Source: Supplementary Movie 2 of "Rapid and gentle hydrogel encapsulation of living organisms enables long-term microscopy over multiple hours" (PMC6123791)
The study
The authors embed living animals, mainly the nematode Caenorhabditis elegans, in a polyethylene glycol (PEG-DA) hydrogel crosslinked by brief light exposure, and test how gel, light and buffer conditions affect immobilization and imaging.

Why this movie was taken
To compare young adult worms embedded in 20% PEG-DA hydrogel under different solution conditions. Three panels are stacked, each labelled: top, imaged in buffer; middle, in sodium azide, a paralytic (the movie legend says 1 mM, the main text 25 mM); bottom, imaged in buffer after pre-exposure to 500 mM glycerol, a hyper-osmotic solution. The images are greyscale and appear to be transmitted light; no fluorescent marker is described for this movie. The strain and magnification are not stated for it. The printed clock, in the bottom panel, runs from 0.0 to 29.9 s over 300 frames (about 0.1 s per frame); playback is accelerated 3x. No scale bar is visible.

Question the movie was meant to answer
How much, if at all, do embedded worms move within the hydrogel under each of the three conditions?

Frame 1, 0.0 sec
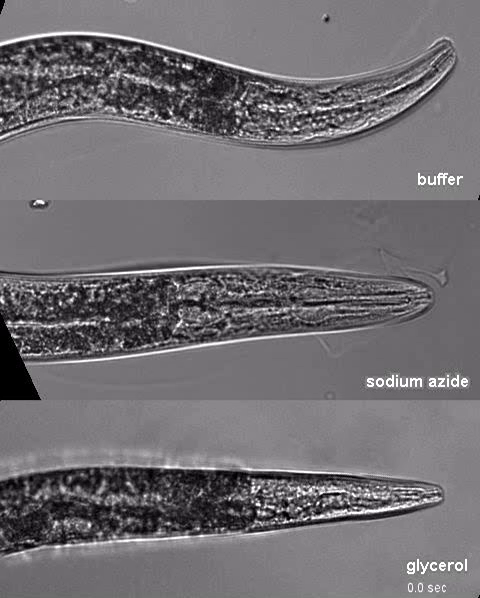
Each panel shows the front of a young adult C. elegans held in a crosslinked gel, head to the right. The pharynx, a muscular pump, runs back from the mouth through the clearer head region and meets the intestine, whose cells are packed with light-scattering granules and look abruptly darker. Around them, body-wall muscle pulls on a flexible cuticle kept taut by internal pressure. Normally, motor neurons contract dorsal and ventral muscle alternately, producing bending waves, while the pharynx pumps on its own rhythm.

The experiment asks what the gel alone can restrain. Azide blocks mitochondrial cytochrome c oxidase, so it should starve muscle and neurons of ATP. Hyperosmotic glycerol draws water out of the worm, lowering its turgor and volume, and could alter both its muscle mechanics and its fit in the gel.

The buffer worm is held in a shallow S, with its head curved to one side, consistent with a bend captured as the gel set or with active muscle now. The azide worm is nearly straight, as expected of relaxed muscle, and its pharynx is well resolved. The glycerol worm is also straight, with a narrow, tapering head, possibly from shrinkage, though its prior size is unknown. One frame cannot show who is moving.

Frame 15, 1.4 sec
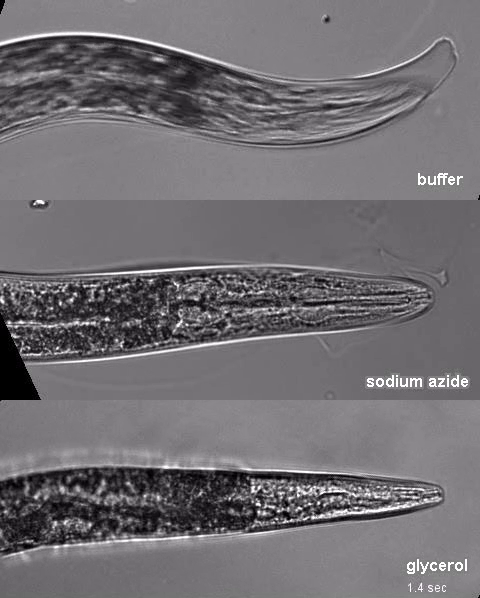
The buffer worm's neuromuscular system is active: the animal pulls itself backward through its own mould in the gel. For about 1.2 s its head makes only slight shifts at the tip, then by 1.4 s it has withdrawn, leaving an empty head-shaped pocket. Pharynx, head tissue and intestinal granules all streak lengthwise and the dark front of the intestine has moved tailward, so the visible body is moving fast, probably by backward locomotion or by dorsal and ventral muscle shortening together. The tail is out of view, so these cannot be separated.

The pocket's outline barely changes, so the gel blocks sideways bending but lets the smooth cuticle slide. This favours the first note's idea that the S shape was set by the gel rather than held by muscle.

The azide and glycerol worms show no visible movement, pharynx included. For azide this fits energy-starved muscle; for glycerol, whether muscle is quiet or the fit is tighter remains open.

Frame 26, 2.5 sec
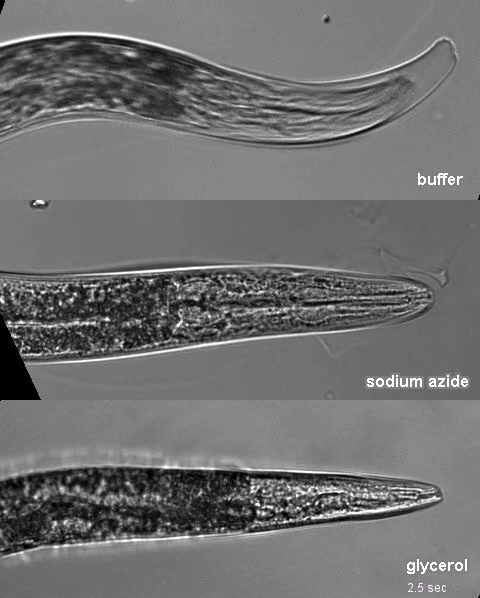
The buffer worm is shuttling back and forth in its mould, so its neuromuscular system is still driving movement that the gel cannot stop. From 1.4 to about 2.0 s the head slides forward and nearly refills the pocket. It pauses briefly, with intestinal granules and cell borders sharp, then withdraws within about 0.4 s, farther than before. Granules streak during this retreat but stay fairly crisp during the advance, so withdrawal is faster.

Head tip and intestine front retreat by similar distances, so the visible body slides as a unit with little head compression. Any shortening probably lies farther back. The fast stroke is probably muscle-driven; the slower return could be forward locomotion or elastic recoil of the pressurised body.

The azide worm remains still. The glycerol worm's nose shifts slightly and its pharyngeal outlines change a little, perhaps from weak remaining muscle activity, but its body does not slide.

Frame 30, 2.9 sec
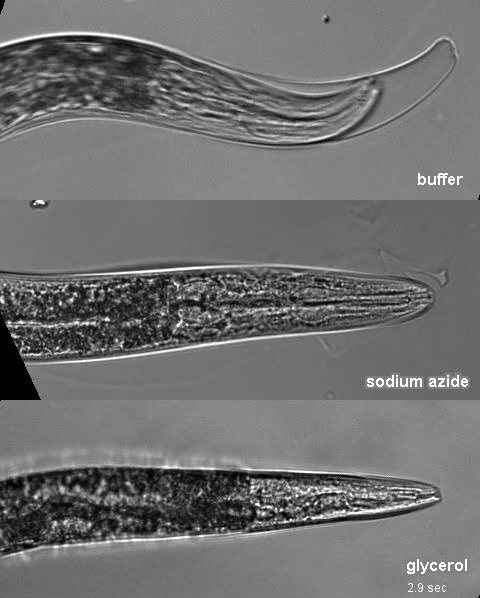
The buffer worm keeps backing through its mould, and the effort comes in pulses. The withdrawal nearly stalls at about 2.6 s, when the intestinal granules briefly sharpen, then picks up again through 2.9 s as granules and pharynx streak lengthwise. The head tip and the front of the intestine retreat by about the same distance, so the head and pharynx region is still being carried back rather than shortened. This deeper second stroke looks more like sustained reversal, or renewed shortening farther back, than a single twitch, but the hidden tail could still settle it.

The head has now backed into a wider part of the mould and gained room to bend. Its nose lies near one wall while a gap opens along that same side behind it, probably because head muscles are curving it more than the channel does. So confinement weakens as the worm retreats.

The azide worm remains still. The glycerol worm's nose creeps back a very little more, by well under 1% of its head length, but its body does not slide, so the earlier nose shift has not grown into locomotion.

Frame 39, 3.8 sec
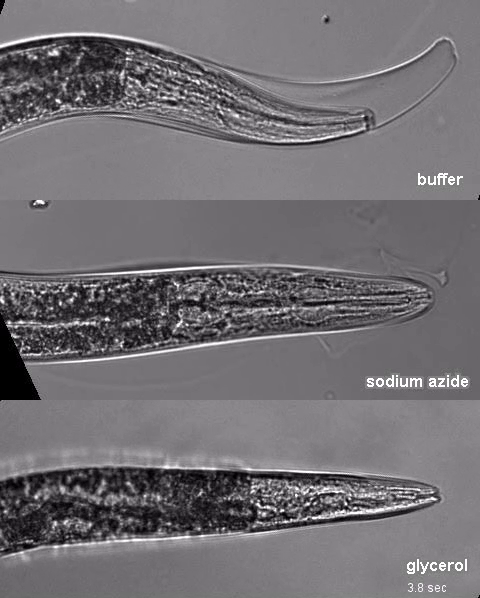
The buffer worm switches from a fast backward stroke to steering its head. The intestine's front keeps retreating with its granules streaked until about 3.2 s, then only creeps as the granules and intestine-pharynx border sharpen. Meanwhile the nose swings across the mould between about 3.0 and 3.5 s, uncurling until it rests against the opposite wall. Head muscles probably caused this by contracting on one side and relaxing on the other, although release of the earlier bend could contribute. This supports the view that retreat gives the head room to bend.

Head and intestine no longer move as a unit: the intestine's front slides back while the nose mainly moves sideways. The head looks slightly longer and slimmer, perhaps as it uncurls and shortened muscle relaxes, though tilt or rolling could mimic this.

The azide worm stays still. The glycerol worm's lips have drawn back slightly, by about 2% of its head length in all, and the rim of their empty imprint in the gel begins to show ahead of them. Its pharynx-intestine border hardly shifts, so this is a small movement of the head end without sliding of the body.

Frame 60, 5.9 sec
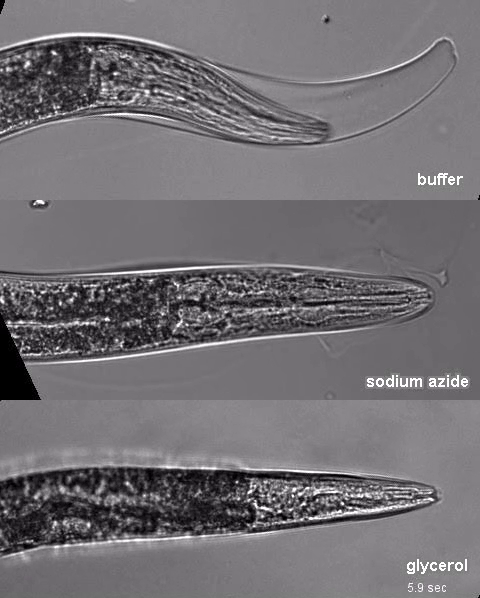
The buffer worm keeps backing up, but at a creep, and only near the end does its head pull in faster. From 3.8 to about 5.6 s the front of the intestine slips steadily tailward, its granules mostly crisp, and the nose follows at a similar pace. This slow, sustained retreat looks less like elastic recoil and more like continued muscle drive from the hidden body, perhaps a weak reversal wave working against wall friction. Between 5.6 and 5.9 s the nose withdraws sharply while the intestine keeps creeping. The lips, crisp until then, go out of focus, so head muscles are probably tilting the nose out of the focal plane, with or without some true shortening. The empty pocket keeps its shape.

The glycerol worm now makes its first clear head movement. From about 4.5 to 5.2 s its nose pulls back until it sits about 4% of a head length behind its starting place, leaving an empty imprint of the lips in the gel. The front of the intestine shifts by less than half as much and the midbody hardly at all, so the head shortens against an anchored body. The mouth parts stay sharp, which argues against tilt or focus drift. A pull lasting well under a second is too fast for osmotic volume change, so head muscles probably contract together; glycerol has not paralysed them.

The azide worm remains still.

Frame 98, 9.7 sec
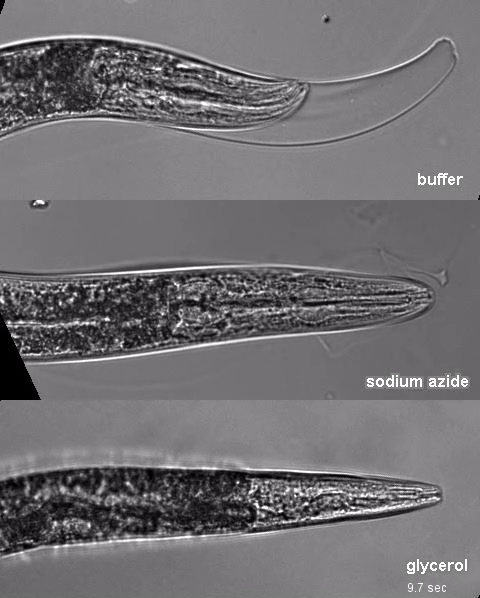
The buffer worm reverses direction: its retreat runs out by about 7.2 s, and it then creeps forward, probably as its motor circuit switches from backward to forward drive, though elastic return remains possible. The front of the intestine slips tailward, then regains roughly its 5.9 s position, but the nose recovers only part of its loss. The head therefore looks shorter and broader. For much of this time its end is a smooth, rounded contour with no lips in view, so the nose is probably curled toward or away from the viewer, which by itself would foreshorten the head.

Between about 7.8 and 9.3 s the nose swings from one wall of the pocket to the other, blurring midway, and by 9.7 s it curves against the new wall. The blur again points to movement out of plane. In larvae, motor neurons that supply the four muscle quadrants separately allow such three-dimensional turns (PMC5384828), and head muscles probably do something similar here.

The azide worm remains still. The glycerol worm's nose creeps forward again, regaining half or more of its lost length while its intestine border holds. This slow return after a quick pull fits muscle relaxing and internal pressure re-extending the head, and favours real head movement over focus drift.

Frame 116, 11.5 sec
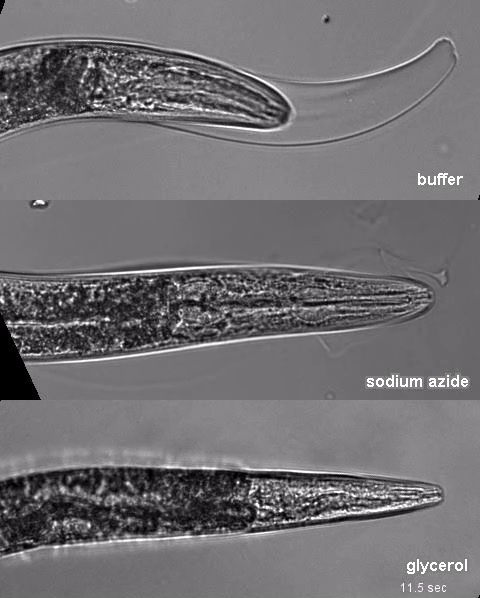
The buffer worm is now making repeated head bends as its slow forward creep gives way to a brief back-and-forth. Its nose first uncurls and pulls in slightly by 10.3 s, blunting the head, then extends and curves back against the same wall by 10.6 s. It next sweeps across the pocket, blurring at 10.9 s, and bends the opposite way by 11.2 s. Such a quick reversal of curvature fits head muscles on opposing sides taking turns to contract, as in foraging or exploratory head bending; elastic straightening alone would not carry the head past straight into the opposite bend.

By 11.5 s the front of the intestine has also slipped tailward, so the final withdrawal combines body sliding with bending and perhaps slight head shortening. The forward creep was therefore not sustained locomotion. The pocket keeps its outline, so these bends use free space rather than deforming the gel.

The azide worm stays still. The glycerol worm shows at most a minute nose extension, with no body sliding.

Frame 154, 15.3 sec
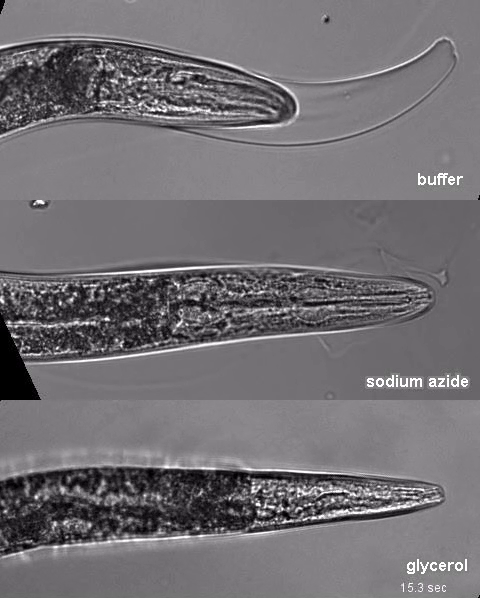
The buffer worm's neuromuscular system now drives head bending almost without travel. The front of the intestine creeps forward only slightly overall, so hidden body muscle is producing little net thrust, or opposing drives nearly cancel. Between 11.5 and 13.4 s the angled head straightens, staying blunt. It dips back by 14.0 s, sweeps to the opposite wall and curves sharply by 14.7 s, then returns by 15.3 s.

The pharynx bends with the head, and the nose reaches farther forward mid-sweep than the intestine's small shift explains. The blunt end shows no lips, only a rounded contour in which the internal lines curl over, so the nose is probably bent toward or away from the viewer and lengthens in view as it swings back into the plane. Muscle on one side probably contracts while the other lengthens, in more than one direction around the head. The repeated swings strengthen the case for exploratory head movement, with the bend circuit active while locomotion is weak.

The azide worm stays still. The glycerol worm's intestine border holds while its nose and pharynx settle slowly forward to nearly their starting position, apart from a slight bend of the mouth region near 12.2 s, so its head has nearly completed its re-extension.

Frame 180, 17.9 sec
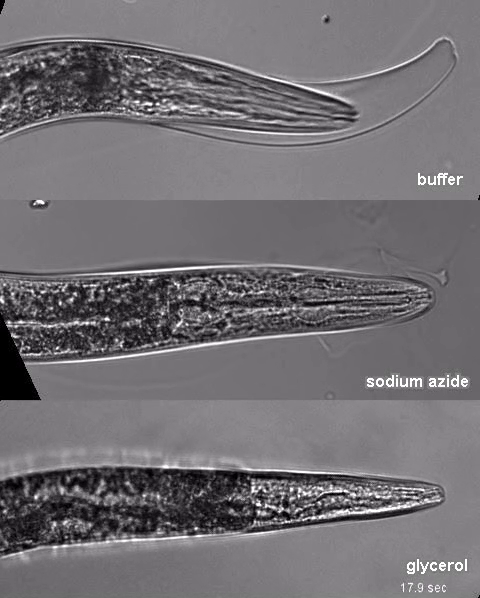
The buffer worm breaks out of its bending-in-place phase and surges forward in its mould, lengthening its head as it goes. Until 17.0 s the activity is confined to the head: the nose extends by roughly a tenth of a head length at about 15.9 s, draws back, and curls into a blunt tip by 17.0 s while the front of the intestine barely shifts. Inside that blunt tip the head's internal lines loop over and no lips show, so the nose is probably curled out of the focal plane. The nose is advancing by 17.5 s and moves much farther by 17.9 s, with pharynx and intestinal granules streaked lengthwise.

The nose gains more than twice as much ground as the intestine's front, so this is both forward sliding and head extension. Some of the extension is the curled nose opening back into the plane; head muscles are probably relaxing too, letting internal pressure draw the head out as hidden body muscle pushes forward. Unlike the earlier, slower advance, this one is fast enough to streak granules, so speed no longer marks backward strokes as the only muscle-driven ones, though sudden elastic release remains possible.

The azide worm stays still, and the glycerol worm shows no clear body or nose displacement.

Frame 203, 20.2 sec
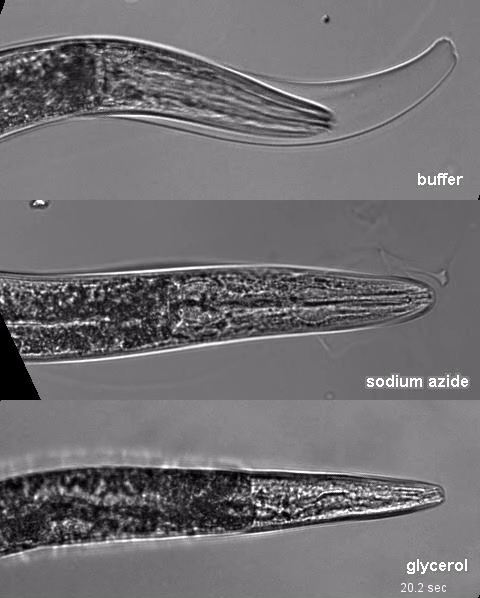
The buffer worm's forward surge runs out, holds briefly, then turns into a backward stroke, so forward drive is again too brief to refill the mould. The nose and the front of the intestine slow through 18.3 s and nearly stop by 19.0 s, well short of the pocket's end, while pharynx and granules sharpen as the worm settles. It begins slipping tailward by 19.4 s, gains speed, and by 20.2 s is streaked lengthwise, with its nose angled toward one wall.

The nose loses about twice as much ground as the intestine's front. The head therefore shortens as it slides back, the mirror image of the surge. Head muscles probably contract on opposing sides while hidden body muscle pulls backward, although bending or tilt could account for some of the shortening. A pause followed by accelerating withdrawal fits renewed muscle drive better than recoil that merely fades out.

The azide worm stays still. The glycerol worm's body and nose hold position, with only minor changes in pharyngeal outline.

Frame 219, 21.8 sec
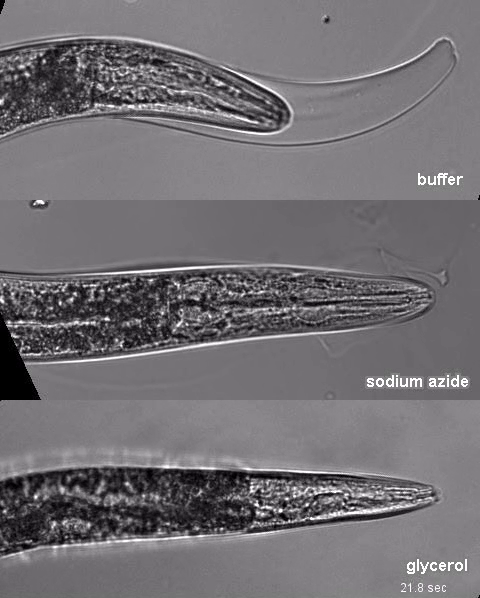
The buffer worm's backward slide slows to a creep by about 20.5 s, and head muscles take over, bending the head repeatedly. The intestinal granules sharpen as the nose flicks to the opposite wall. The head then straightens through a blur at 21.0 s, which suggests lift or roll, and angles back the other way by 21.8 s. The nose withdraws more than twice as far as the front of the intestine, leaving a broad, blunt head. The lips and mouth tube, visible when the nose touched the wall, disappear into a smooth rounded end from about 21.3 s. That favours a nose curled toward or away from the viewer over simple squeezing of the head, although opposing muscles could also be contracting together.

The glycerol worm's nose pulls back abruptly between 21.5 and 21.8 s, by about 3% of its head length, leaving an empty imprint of its lips. Its pharynx follows by less and the front of the intestine by about a quarter as much. Its mouth parts stay sharp, so this is real head shortening and head muscle probably remains active. Glycerol has not produced complete paralysis, but the body still does not slide.

The azide worm remains still.

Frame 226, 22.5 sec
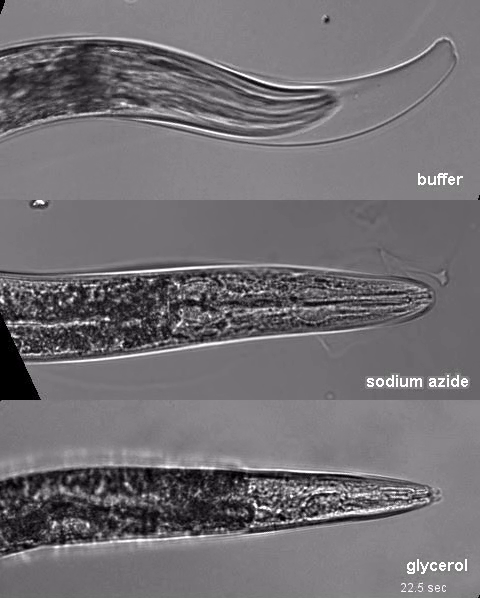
The buffer worm's head uncurls and leads a new forward surge. It holds blunt until 22.0 s. By 22.2 s the nose is pushing forward and swinging toward the opposite wall, and by 22.5 s the head is longer, slimmer and curved along the mould. The front of the intestine starts forward at nearly the same time but covers only about a third of the nose's distance until 22.4 s, when its granules streak and it speeds up.

Extension therefore leads and body travel builds behind it. Head muscles that held the curl probably relax, letting internal pressure straighten and lengthen the head, while hidden body muscle adds growing forward thrust. Return of the nose into the focal plane accounts for some of the apparent lengthening. Sudden elastic release may help, but the nose also changes its bend, so head muscles are probably steering.

The glycerol worm's nose keeps retracting until about 22.5 s, reaching about 5% of its head length behind where it was at 21.5 s. The lobed outline left ahead of it is the empty imprint of its lips, not the nose itself. Its intestine front has moved back by only about a third as much, so the shortening is graded toward the tip, as expected if head muscles contract together against a body held by the gel. The azide worm remains still.

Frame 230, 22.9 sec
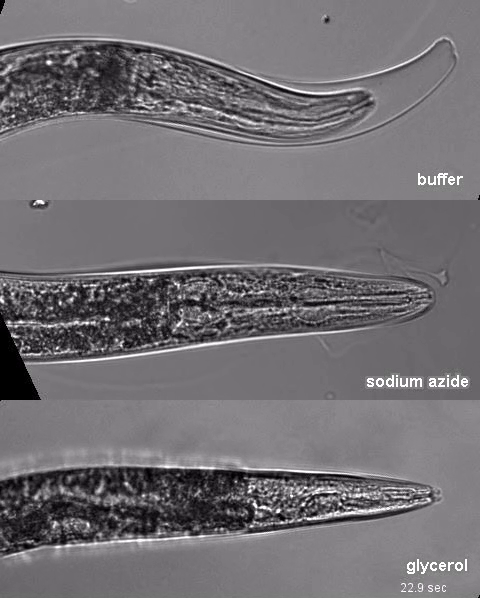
The buffer worm's surge passes from head extension to whole-body forward sliding, so hidden body muscle is probably now supplying most of the advance. The nose moves forward at a fairly steady pace, and the front of the intestine covers roughly two-thirds of the same distance. The intestine had lagged well behind when the surge began, so the head is still lengthening, but this now accounts for only the smaller share. That order, with the head released first and the body pushed after it, fits forward drive better than a single elastic rebound, although stored strain farther back could still help.

By 22.9 s the intestinal granules and head tissue have sharpened, suggesting the slide is slowing, with the nose still short of the pocket's end. The head follows the curve of the unchanged mould without a new lateral swing, so the gel is again guiding the body's path.

The azide worm shows no visible movement. The glycerol worm's nose stays withdrawn behind the empty imprint of its lips, easing forward only minutely, so its head muscles are probably still holding the contraction.

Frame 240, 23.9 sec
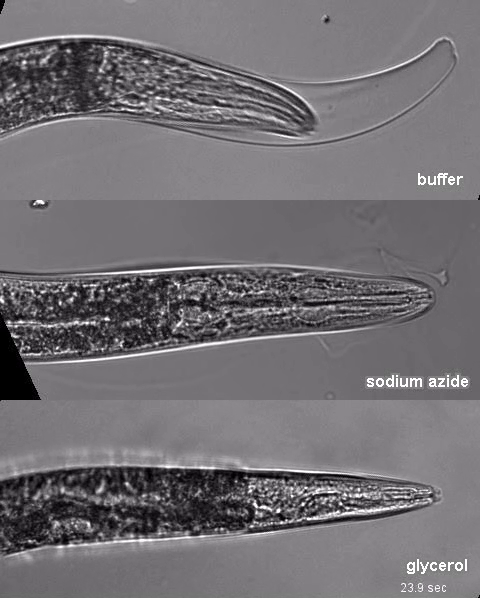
The buffer worm turns its forward surge into another backward stroke, with the head changing its bend as the retreat begins. By 23.1 s the nose has blurred and started back; it then swings across the mould to reach the opposite wall at about 23.4 s. Head muscles on that side are probably contracting while those on the other relax, since the curvature reverses faster than the body slides.

The front of the intestine slips tailward more slowly at first. Nose and intestine nearly pause around 23.6 to 23.7 s, then withdraw together by 23.9 s, when granules streak and a gap opens behind the nose on its curved side. This second pulse suggests renewed backward drive from hidden body muscle rather than one fading recoil. The nose loses about twice the intestine's distance, so the head probably shortens too, although its sharper bend accounts for part of that loss.

The azide worm shows no clear displacement. The glycerol worm's head stays shortened, its nose still set back from its lip imprint by nearly the full amount, so the contraction is held rather than twitch-like.

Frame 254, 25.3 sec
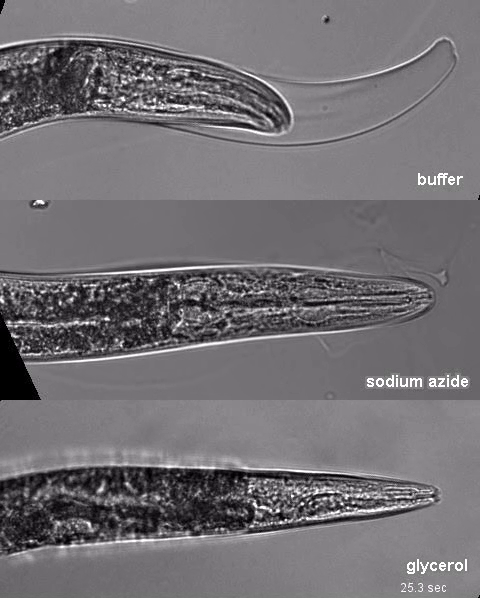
The buffer worm's backward stroke fades, and head muscles curl the nose into a tight hook, then partly release it. The nose withdraws quickly until about 24.4 s, slows and nearly stops by 24.8 s, while streaked granules sharpen and the front of the intestine slips tailward by a smaller amount. The hook is tightest at about 24.4 to 24.8 s, with the tip near the wall, so muscle along the inner side of the bend is probably strongly contracted. Much of the extra nose loss therefore comes from bending; the broad, blunt outline may add some real shortening or some tilt out of plane.

By 25.3 s the nose lifts slightly off the wall and the hook opens, yet the intestine's front still creeps tailward. Head bending and body travel are again uncoupled, as if the bend is relaxing while weak backward drive, or slow elastic settling, continues behind.

The azide worm remains still. The glycerol worm's nose eases partway back into its lip imprint between about 24.2 and 24.8 s, then starts to withdraw again, without sliding of the body. This partial release and renewed pull fit active head muscle better than focus drift.

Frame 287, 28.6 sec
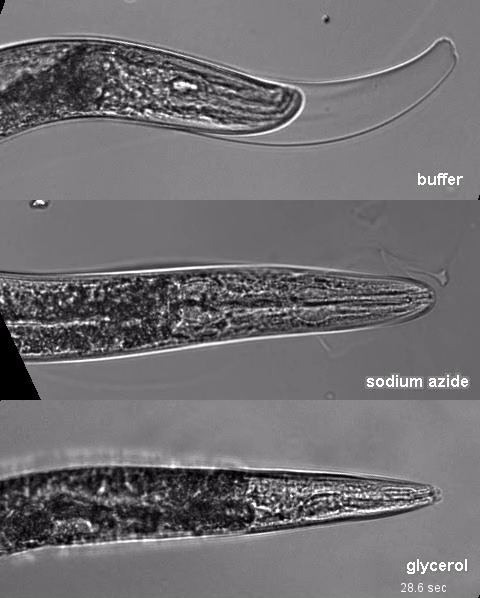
The buffer worm returns to head bending nearly in place, opening its hook and then swinging the nose from side to side. By 25.8 s the nose has straightened, with almost no forward gain. It flicks toward the opposite wall at about 26.7 s, curls back the first way by 27.3 to 27.5 s, straightens again by 28.0 s and curves toward the opposite wall by 28.6 s. Passive release might explain the first straightening, but the repeated reversals point to head muscles on opposing sides taking turns.

The head stays short and broad with a rounded, lipless end between swings, so the nose is probably also curled out of the focal plane; persisting co-contraction is possible but not needed. The intestine's front creeps forward only late and modestly, suggesting weak forward drive or slow elastic return. A bright structure, possibly part of the pharyngeal lumen, is in view from 25.8 s, and the intestine's outline later changes; both suggest some roll or tilt accompanies the bending.

The azide worm remains still. The glycerol worm's nose withdraws again behind its lip imprint by about 27 s and stays there while its intestine border shifts little, so head muscle activity still produces no sliding.

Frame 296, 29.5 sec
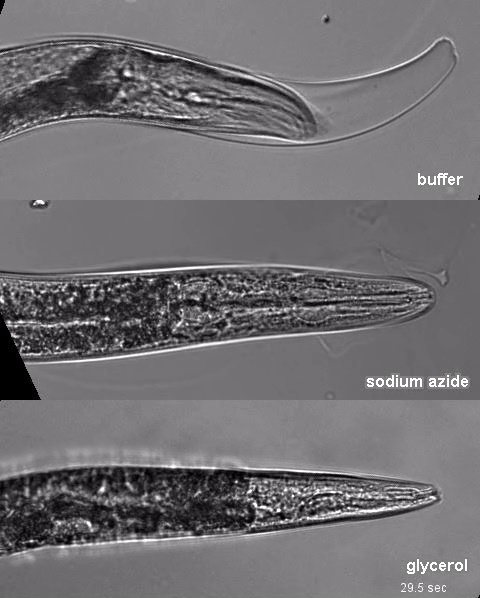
The buffer worm's head muscles reverse the bend again, and this time its body follows with a forward slide. The nose barely advances until about 29.0 s as it swings off one wall. It then curves sharply toward the opposite wall by 29.4 s and pushes forward, blurred, at 29.5 s. The front of the intestine starts forward by about 29.0 s and covers a distance similar to the nose, so most of this advance is body travel rather than head extension. Renewed forward drive from hidden muscle is likely, though release of stored strain could contribute.

The bright structure in the head gains a clear oval outline, as one of the pharyngeal bulbs would, then dims while another brightens at the pharynx-intestine junction, possibly the valve. The intestine's front edge turns oblique and a paler band, perhaps gonad, widens beside it. Together these show that the worm is probably rolling about its long axis, which its mould allows.

Near the recording's end, the pocket remains largely empty and unchanged: the gel holds its shape but does not stop the worm. The azide worm remains still. The glycerol worm's nose begins to move forward again from about 29.0 s, starting to refill its lip imprint without body sliding, as expected if head muscle relaxes.

